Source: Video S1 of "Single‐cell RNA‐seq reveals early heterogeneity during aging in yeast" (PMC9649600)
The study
The authors study replicative ageing in the budding yeast Saccharomyces cerevisiae, where a cell's age is counted as the number of daughter cells it has produced. They re-analyse earlier single-cell imaging (Zhang et al., 2012) and sequence the RNA of single cells isolated at different ages.

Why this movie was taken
It is an example of the earlier imaging, in which yeast in a microfluidic device were followed through life. Single panel, grey bright-field images with no fluorescent marker visible in the frames supplied. Cells were grown in rich liquid medium (YPD), with the culture at 30°C before loading. Imaging strains were wild type (BY4741 and BY4742) and an Hsp104-GFP strain in BY4741; which one is shown is not stated. Images were taken every 10 min; the printed clock runs from 0 to 2990 min over 300 frames (187 by 187 pixels). No scale is given. The text does not name the square outline around the cells.

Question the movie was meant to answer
When, and how many times, does each individual yeast cell divide as it ages?

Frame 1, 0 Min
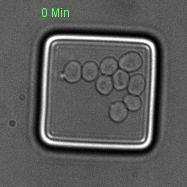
These are budding yeast, each enclosed by a stiff cell wall that shows as a dark rim because it and the cytoplasm refract light differently from the medium. In rich medium, a yeast cell passes a size and nutrient checkpoint in G1, then polarises actin and secretion toward one cortical site. A bud grows there, receives a nucleus and organelles, and is cut off by septation. Division is asymmetric: in other work, mothers retain damaged proteins, extrachromosomal rDNA circles and other ageing factors, while daughters start largely rejuvenated. Mothers therefore stop dividing after a limited number of buds, typically a few tens, and the experiment counts those buds and the intervals between them. The square is probably the end of a soft PDMS column that traps mothers against the glass while flow feeds them and carries daughters away, as described for this type of device [PMC3493551].

At the start, about nine cells lie in a loose single layer, leaving much of the square free. Their smooth, rounded-to-oval outlines suggest intact, turgid cells, and faint internal texture probably reflects vacuoles or other organelles. The leftmost cell has a tiny bright point on its free flank, probably a bud just emerging, so at least one cell seems to be cycling. Some touching pairs, such as the lowest two, could be mother and large bud or merely neighbours; one still image cannot tell. Age cannot be read here, although most cells in a growing culture are young.

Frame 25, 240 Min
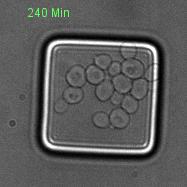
The mothers are cycling quickly, as young cells in rich medium should. The leftmost one shows the rhythm. The bright point on its flank at 0 min was an emerging bud, which was a sizeable sphere by 40 min. A second bud had started at about the same site by 80 min and a third by 160 min, giving a cycle of roughly 80 min. Reuse of one pole fits axial budding, in which haploid cells (as the BY strains are) mark the last division site with landmark proteins that recruit Cdc42.

The first daughter, pushed aside by the second bud, stayed, grew nearly to its mother's size and made its own first bud at about 205 min, some 130 min after its mother had started her next one. This delay fits the longer G1 of small newborn cells, which must dilute or inactivate Whi5.

The two lowest cells each began a bud by 10 min, so they were neighbours, not mother and bud. Most original cells remain, but an upper one has been lost, and so has the smaller of the lowest pair. Later daughters also vanished, so retention is imperfect and mothers must be tracked individually.

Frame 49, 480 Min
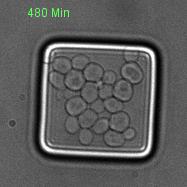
The mothers are still in fast, youthful cycling, with no sign of slowing. The lowest mother shows it best. She started buds at about 250, 330 and 410 min, each near the junction with the previous daughter, so her interval stays at 80 min and fits continued axial budding. The small sphere that appeared at 440 to 450 min is probably not hers: it arose on the far tip of her large daughter, while her own 410 min bud was still enlarging on her other side. The leftmost mother's first daughter, once past its slow first G1, has made successive buds at about the same pace, as expected of a cell that has reached budding size.

Cells under the pad rise only from about 15 to 20, far below the roughly eightfold increase three cycles would give, so most progeny are being removed. Mothers may go too: the large cell at the right edge and its companion disappeared between 460 and 470 min, a loss from view that should not be scored as death. The smooth oval inside the large upper-right cell is probably its vacuole, not evidence of ageing by itself.

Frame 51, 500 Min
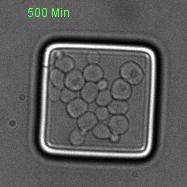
Several cells are starting a new cycle within minutes of each other, and progeny are leaving at the same time. The lowest mother has a fresh bud on her underside, first visible at 490 min, about 80 min after her last, so her rhythm is unbroken. The upper-left cell has probably begun one too, and a tiny bud in the central cluster has become a distinct sphere in 20 min. That fits secretion being directed into the bud while the mother's wall barely expands, although crowding hides the central bud's parent.

The large daughter below the lowest mother and the small sphere on its tip were both still present at 490 min and gone by 500. They left together, which supports the sphere being the daughter's own bud and shows that flow can carry away a mother and bud as a unit, erasing that branch of the lineage.

The oval inside the large upper-right cell has given way to mottled texture, perhaps vacuole remodelling, though a focus shift could do this; nothing suggests death.

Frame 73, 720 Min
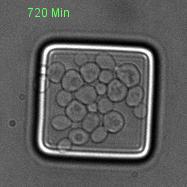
The mothers are still dividing at a youthful pace, and the crowd is renewed as fast as it is cleared. The large upper-right mother began a bud on her inner flank by 650 min, which was a clear sphere by 680; by 720 a new bright point had appeared near that site, an interval of roughly 70 min. Such reuse again fits axial landmarks recruiting Cdc42. The lowest mother, who budded at 490 min, began again on her underside near 570 and on her left flank at about 660, so she keeps her interval of 80 to 90 min.

Cells under the pad peaked around 650 to 680 min and then fell. A pair straddling the lower edge at 650 was gone by 680, direct evidence of progeny leaving, while the large mothers kept their neighbours. Size probably decides this: large cells are better gripped. The dark-centred cell near the lower edge probably has an organelle in focus; one frame cannot show decline.

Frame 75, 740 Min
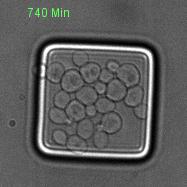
The large upper-right mother has committed to another cycle. The bright point on her inner flank at 720 min has become a small oval bud within 20 min, confirming the event I had only suggested. Growth this fast in one spot fits actin cables carrying secretory vesicles to the new bud while her own wall barely expands.

The lowest mother is probably following. The neighbour at her lower flank, likely her last daughter, has moved away, and by 740 min a bright point marks that vacated side. Septum digestion would free the daughter, and a bud beside the old division site would again fit axial landmarks. Another bright point has appeared between two lower-left cells, but its parent is unclear.

The cell above the upper-right mother's bud slid to the pad's edge and was then lost, presumably washed out. The dark centre in the cell near the lower edge has faded, so it was probably an organelle passing through focus, not decline.

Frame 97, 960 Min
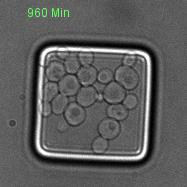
The mothers are still cycling at a youthful pace after 16 hours, and the large upper-right one now gives a clear series. Her 720 min bud was a full-sized daughter by 780, a new bud stood on her upper flank at 810, another at 890, and a bright young one at 960. That is roughly one every 70 to 80 min, so G1 has not visibly lengthened. Each bud arises near the last, which strengthens the case for axial landmarks, though her confined position may also favour the free side.

The lowest mother has a small bud on her underside at 920 that is a large sphere by 960, rapid growth consistent with polarised secretion. A bright point beside the central mother is probably another bud, its parent uncertain.

Progeny again leave faster than they accumulate: the lower-left corner has emptied, and several small central cells went after 920, while the big mothers stayed. This fits size-dependent retention; nothing suggests death.

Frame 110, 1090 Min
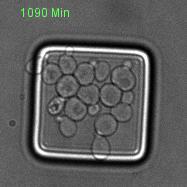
The movie's first apparent death has occurred, and the mother beside it may have stalled. The left-side cell was smooth and plump at 1010 min, but by 1020 it had shrunk into a granular, highly refractile body that stays so to 1090. Collapse within 10 min suggests plasma-membrane failure: turgor is lost and the cytoplasm condenses inside the remaining wall, although bright-field alone cannot prove it. Old age is an unlikely cause. The cell began as a bud on the lower flank of the mother above it (the leftmost mother at the start) at about 900 min, so it died only about 110 min later, at roughly four fifths of her outline area.

That mother had been budding at this place about every 70 to 80 min. A bright point appeared there at 1010, probably her next bud, but nothing grew from it, and from about 1070 her cytoplasm looks mottled. The corpse still tapers to a bright neck beside her, so the two may not have separated fully; a shared failure is only a guess.

The upper-right mother started new buds at about 1010 and 1080, so her cycle remains near 70 min. The lowest mother budded at 980 but not again until 1090, one unusually long interval.

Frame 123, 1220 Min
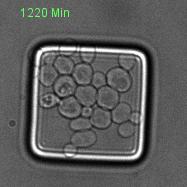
Most mothers are still cycling fast, but two cells now stand out from that rhythm. The upper-right mother's 1080 to 1090 min bud was a large daughter by 1130, and a new bud was starting by about 1160. The upper-central mother, starting buds at about 1080 and 1150, keeps nearly the same 70 min pace. The lowest mother's next bud appears around 1170, about 80 min after the last, so her long interval was not the start of a steady slowing; its predecessor, the long oval cell below, is itself budding by 1190 to 1200.

The small sphere between the lower-left and lowest mothers has instead not grown in 130 min and has turned granular, so it is probably an arrested or dying small cell or bud, its parent unclear. The collapsed cell stays shrunken and granular, supporting death.

The mother above it has gone from mottled to coarsely granular and shows a refractile inclusion by 1220, perhaps vacuole remodelling. Her internal contrast began rising soon after 1020 and has nearly doubled, while her neighbours' has not changed. She has grown no clear bud since the one that died, so she may have left the cycle; her rounded outline argues against lysis.

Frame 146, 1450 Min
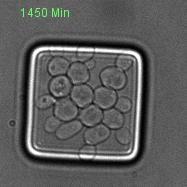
Most mothers keep dividing at 24 hours, but losses and one stall are making the population uneven. The upper-right mother started buds at about 1230, 1310 and 1410 min, so her interval has gone from 70 to 80 and then 100 min, perhaps the first sign of slowing. The lowest mother started buds near 1275 and 1370, about 95 to 105 min apart, also longer than before.

The upper-left flank cell, plump at 1240, was a shrunken, refractile ring by 1250, probably from membrane failure and lost turgor; it was displaced toward the edge and gone by 1350, so it was probably washed away. The earlier dead cell kept its condensed contents until 1320 and by 1330 was a faint shell with one dark spot, as if they had leaked out or been degraded about five hours after death. The small granular sphere never grew and is gone.

The granular mother stays round but still shows no assignable bud, even with her left flank exposed at 1410 and 1450, so arrest is now likely. Several cells near the lower mothers, including the lowest mother's own buds, are elongated; prolonged polarised growth, sometimes seen in buds of ageing mothers elsewhere, could explain this, as could crowding.

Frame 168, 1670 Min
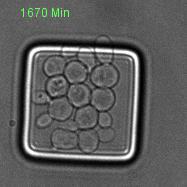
Most mothers are still budding at about 28 hours, while the granular mother has almost certainly left the cycle. Nothing has grown from her since a bright point on her flank near 1010 min, some 660 min ago. Her outline has also stopped enlarging, whereas the lower-left and upper-right mothers have gained about a tenth in area since 1200, so growth as well as budding has halted. Her fine granules have coarsened into a few dark bodies since about 1500 min, and by 1670 her outline is slightly angular. Vacuole fragmentation or fusion, or condensing cytoplasm in a failing cell, could produce this; she has not collapsed, so I would score arrest rather than death.

The upper-right mother started buds at about 1500 and 1590, each about 90 min after the last. The later one is a long cell by 1630 and straddles the pad's edge by 1670. The lowest mother budded at 1460, then drew out a pointed flank from about 1610 and has a new, already elongated bud beneath her by 1660, a gap near 180 min. The small sphere at her other side, first seen near 1610, is more likely the right-hand mother's.

Most right-hand progeny washed away between 1550 and 1560, leaving the mothers. The dead cell's faint shell and dark spot persist, its wall apparently outlasting its contents.

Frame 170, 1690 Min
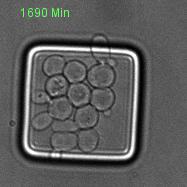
The upper-right and right-hand mothers have each started a new cycle just as their last progeny moved or washed away. By 1690 min a small bud stands on the upper-right mother's outer flank, beside the neck joining her to the elongated daughter straddling the edge, about 100 min after her last. Both the new bud and its closeness to the last site fit axial landmarks recruiting Cdc42.

The small cell under the right-hand mother was lost between 1680 and 1690, exposing a tiny bud on her at nearly that spot, which supports her as the lost cell's parent.

The oval cell beside the lower-left mother, probably her bud, has enlarged markedly in 20 min, consistent with polarised secretion. The lowest mother's elongated bud is lengthening along the lower-left mother's underside. The granular mother keeps her inclusions and still shows no bud, supporting arrest without lysis.

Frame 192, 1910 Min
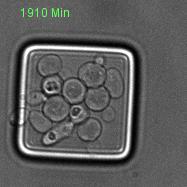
The population is now losing mothers by death, not only by washout. The granular mother stayed plump through 1790 min, but by 1800 she had shrunk into a refractile body with dark clumps, so an arrest of roughly 13 hours has ended in probable membrane failure.

The lowest mother took a different route. Her new bud lengthened into a tube by 1760, some 120 min after it emerged, both turned granular at 1800 to 1810, and both collapsed in the same 10 min step, by 1820. Such synchronous collapse suggests an unseparated mother and bud sharing cytoplasm. Elongation probably reflects prolonged polarised growth during a mitotic delay, making crowding a weaker explanation.

The lower-left mother still budded near 1740 and 1835, so her cycle is 90 to 100 min. The upper-right mother's buds began around 1690, 1800 and 1900, just over 100 min apart compared with about 70 before 1300, a gradual lengthening. The right-hand mother's 1690 bud took over 100 min to reach modest size, and she began another near 1815. The upper-central mother drifted over the pad's edge and was lost between 1890 and 1900, plump and apparently alive: censored, not dead.

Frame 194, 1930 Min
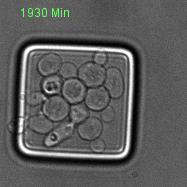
The lowest mother's corpse has now lost its condensed contents. Her refractile body and dark clump were still present at 1920 min, but by 1930 only a pale, angular, faintly textured remnant lies there, while neighbours stay sharp. Condensed cytoplasm probably leaked through a failed membrane or was broken down by released vacuolar hydrolases, leaving mostly wall. The body could also have slipped out of focus. Her tube-shaped partner keeps its dark inclusion, so even if the two collapsed together, their remains are breaking down separately.

Living mothers continue to divide. The upper-right mother's bud has grown from a bright point to a small sphere in 20 min, confirming her start near 1900 and showing that polarised growth still works despite longer cycles. The oval cell beside the lower-left mother has swung outward, consistent with a daughter freed by septum digestion. A bright point on the vacated flank may be the next bud.

Two small spheres, beside the upper-left and lower-right cells, have sharpened too quickly for growth alone, so their birth times and parents remain uncertain.

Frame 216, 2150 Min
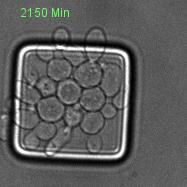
The dead cells are turning into soft husks while surviving mothers keep dividing, one increasingly slowly. The granular mother's corpse stayed refractile with dark clumps through 1990 min but had paled around one dark spot by 2000, about 200 min after collapse; the lowest mother's corpse had paled after about 110. Each change came within 10 min, more like sudden leakage than slow decay. Her outline is now angular where plump neighbours press on it, as expected of a wall without turgor. The tube-shaped partner's dark inclusion shrank to a small spot between 2040 and 2110. The two still join at a bright neck about which the tube pivots, strengthening the case for a bud that never separated.

The upper-right mother's 1900 min bud became a long oval by 2000 and left by 2030 to 2040, when a bright point marked her next bud, itself elongated by 2150. Her interval is therefore now near 135 min, compatible with ageing though G1 and mitotic delays look alike here. The lower-left mother started buds on her flank near 1935 and 2055, probably hers, so her cycle is about 120 min. The new cells also pushed the oldest dead shell aside. The right-hand mother's small bud has not enlarged since about 1970.

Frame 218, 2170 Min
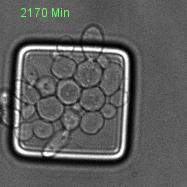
The surviving mothers are starting new cycles as older progeny clear. The bright point on the upper-right mother's flank at 2150 min is a distinct small bud by 2170, beside the neck still holding her elongated daughter. Another bud normally requires mitotic exit, so that daughter has probably completed cytokinesis and is held only by an undigested septum or crowding. This start comes about 110 to 120 min after her previous one, so her slowing is uneven rather than a steady lengthening.

Beside the lower-left mother, a large cell left by 2160, exposing a small sphere on her outer flank that is bigger by 2170. It is probably her next bud, though the cell above could be the parent. A second small sphere is growing in the gap between the central, right-hand and lower-left mothers. A bright point on the right-hand mother's flank at 2100 to 2110 faced this gap, so she may be the parent, but the central mother cannot be excluded. A bright point on the upper-left mother may be another bud.

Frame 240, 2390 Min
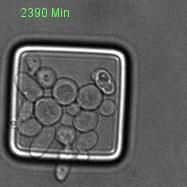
Death and washout have both thinned the survivors. The large oval cell beside the upper-right mother turned granular by 2210 min, contained dark bodies by 2240 and was a shrunken, refractile corpse by 2270. Like the earlier deaths, this suggests membrane failure and lost turgor, here after about an hour of visible decline rather than in one step. A small lump on the corpse may be a bud.

The upper-left mother was lost between 2280 and 2290, and the upper-right mother, still plump, with her elongated daughters between 2300 and 2310, so score them as censored, not dead. Her protruding daughters may have caught the flow.

The lower-left mother's outer sphere of 2170 became an oval cell that stayed on that flank. A different cell, first seen beneath her at 2180 to 2190, grew long, swung outward by 2270 and had left by 2290. A new bud stood in its place at 2270 and was itself long by 2320. If both were hers, her cycles are irregular, roughly 130 and then 85 min, and the long shapes suggest prolonged polarised growth. The lower-right mother's bud, small at 2210, is large by 2350. The little sphere in the central gap has barely grown since about 2240, and the right-hand mother's small bud has still not enlarged: two stalls.

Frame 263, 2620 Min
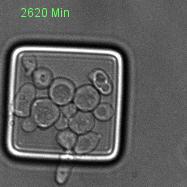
The survivors are separating into one mother still cycling, more slowly, and large neighbours that have probably stalled. The lower-left mother began a new bud at about 2410 min, some 140 min after the last, just before her long daughter washed away by 2430. The new bud became a long oval by 2470, a tube over the pad's edge by 2540 and was gone by 2550. Her next, a small sphere on her lower flank, appears only near 2605. Her latest interval is therefore almost 200 min, and her tube-shaped buds again suggest prolonged polarised growth before mitosis completes.

The two large mothers above her stay plump. No new bud can be assigned to either since the little gap sphere appeared near 2150, about 470 min ago. Both are still enlarging slowly, so biosynthesis has not stopped with division. The round compartment in one is probably an enlarged vacuole, as reported in old yeast elsewhere. The little sphere beside them still hardly grows, which strengthens the case for a stall.

Another bud began in the central gap by about 2460 to 2500, parent uncertain, and pushed an older small cell out; that cell was lost by 2570. The elongated left cell has become granular, a possible early failure, but it has not collapsed; the corpses barely change.

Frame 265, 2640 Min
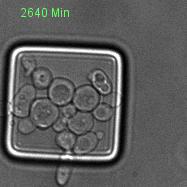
Two cells are growing buds, so division continues among the survivors. The oval cell beside the lowest mother's corpse, near the lower-right corner, has begun a new one: a bright tip on her outer end at 2620 min is a small, distinct sphere by 2640. That speed fits secretory vesicles being delivered along actin cables to one site while the parent's outline barely changes. Her own lineage is uncertain, so this birth cannot safely be added to an original mother's count.

The sphere on the lower-left mother's lower flank has enlarged and shifted outward, supporting my reading of it as her next bud. It is still round, so this bud does not yet show the tube-like growth of her recent ones.

The two large mothers above still show no assignable bud, consistent with a stall, and one keeps her big round compartment. The granular left cell remains plump, so it should not be scored as dead. A faint curved outline now reaches the pad's right edge, but its origin is unclear.

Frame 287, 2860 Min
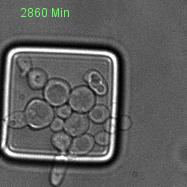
The survivors are slowing further, and poor medium is unlikely to be the cause. At 2790 min, freely drifting cells pass the pad and several carry buds, so growth conditions still appear adequate. The two large mothers have gone about 700 min without an assignable bud yet stay plump and continue to enlarge slowly, which fits intrinsic arrest without lysis.

The lower-left mother's round bud lengthened and reached the pad's edge by 2750. A cell still lies on that flank at 2860, with no clear successor some 250 min after the bud appeared. Her cycle has stretched past her previous interval of nearly 200 min or stopped, perhaps through delayed mitosis or separation.

The oval lower-right cell's bud grew from a tiny sphere to a large one by about 2750, so polarised growth still works there. The granular left cell washed away between 2730 and 2740: censored, not dead.

Drifting cells briefly lodged under the pad, so the curved outline at 2640 was probably a visitor; the cell now straddling the right edge could be one too.

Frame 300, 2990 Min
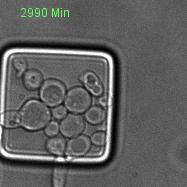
By the end of the movie, nearly all the remaining original cells appear to have stopped dividing while still intact. The two large mothers have gone about 840 min without an assignable bud, yet stay round and plump, so their membranes and turgor probably hold. The lower-left mother shows no clear successor some 385 min after her last bud appeared, about twice her previous interval, making arrest more likely than a long cycle. The cell on her flank slid farther over the pad's edge around 2950 min but still overlaps her. Its dark inclusion and granules could mark vacuole change or early failure; it has not collapsed.

The central spheres barely grow, and the right-hand mother's small bud has stayed the same size for about 1,000 min, so these too look arrested. The cell straddling the right edge was gone by 2950, supporting my reading of it as a visitor. A small refractile body there since about 2960 could be a bud or debris.

Recording ends before these mothers die, so their lifespans are censored; their bud counts may be final, but this movie cannot prove it.

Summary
Budding yeast divide asymmetrically: the mother directs growth into a bud, gives it a nucleus and organelles, then separates from it. Each bud adds to her replicative age. The pad grips large mothers while flow clears most smaller progeny.

Until about 1300 min, trackable mothers mostly budded every 65 to 90 min, often near the previous site, consistent with axial landmarks. Fates then diverged. The upper-right mother slowed from about 70 to 100 and finally 110 to 135 min, before washing away alive. The granular mother (leftmost at the start) grew her last clear bud from about 900; it died at 1020, she stopped budding and enlarging, and she collapsed at 1800. The lowest mother collapsed with her tube-shaped partner at 1820. These changes suggest membrane failure and lost turgor; the corpses later paled to husks. The lower-left mother slowed to almost 200 min and made her last assignable bud near 2605. Two neighbours showed none after about 2150 yet stayed plump to the end. Several cells washed away alive, so their lifespans are censored.

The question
The movie answers this for a few cells, with some assigned buds uncertain. The lowest mother can be followed from 0 min to collapse: about 19 bud starts, near 10, 100, 180, 250, 330, 410, 490, 570, 660, 735, 825, 905, 980, 1090, 1170, 1275, 1370, 1460 and 1640 min. The upper-right mother has 18 between 650 and 2150; earlier ones are unclear. The lower-left mother was herself the bud emerging at 0 min, so her age is known: first bud at about 205, then probably 25 to 30 in all by 2605, several seen only out of focus. Loading age is unknown for the others, though such devices load cells averaging under two bud scars [PMC3493551]. Intervals lengthened late, as reported for this device [PMC3493551]. Crowding hides parentage, 10 min sampling limits timing, bud appearance marks cycle entry rather than separation, and final survivors had not died by 2990.

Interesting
First, mothers enlarge: the lower-left mother's outline area doubled between about 775 and 2990 min, growing throughout and not only after budding slowed. Oversized old yeast may outgrow biosynthetic capacity [PMC6386581]. Arrest alone does not explain size, because the granular mother stayed the same size after she stopped budding, while her two arrested neighbours gained about a third from 1500. Test by measuring volume, density and cycle time, and by varying size genetically.

Second, endings differ: the granular mother stayed round through about 13 hours of arrest, while the lowest kept budding until a final tube-shaped bud. In other work, elongated and round late daughters mark distinct ageing paths involving rDNA silencing loss or mitochondrial decline. Two cells make this tentative; silencing and mitochondrial reporters would test it.

Third, the lowest mother and partner collapsed in the same 10 min step, suggesting shared cytoplasm after failed mitosis or septation. Confidence is moderate, because neighbours could die together by chance. Septin, nuclear and membrane-integrity markers, with photobleaching across the neck, would distinguish these.

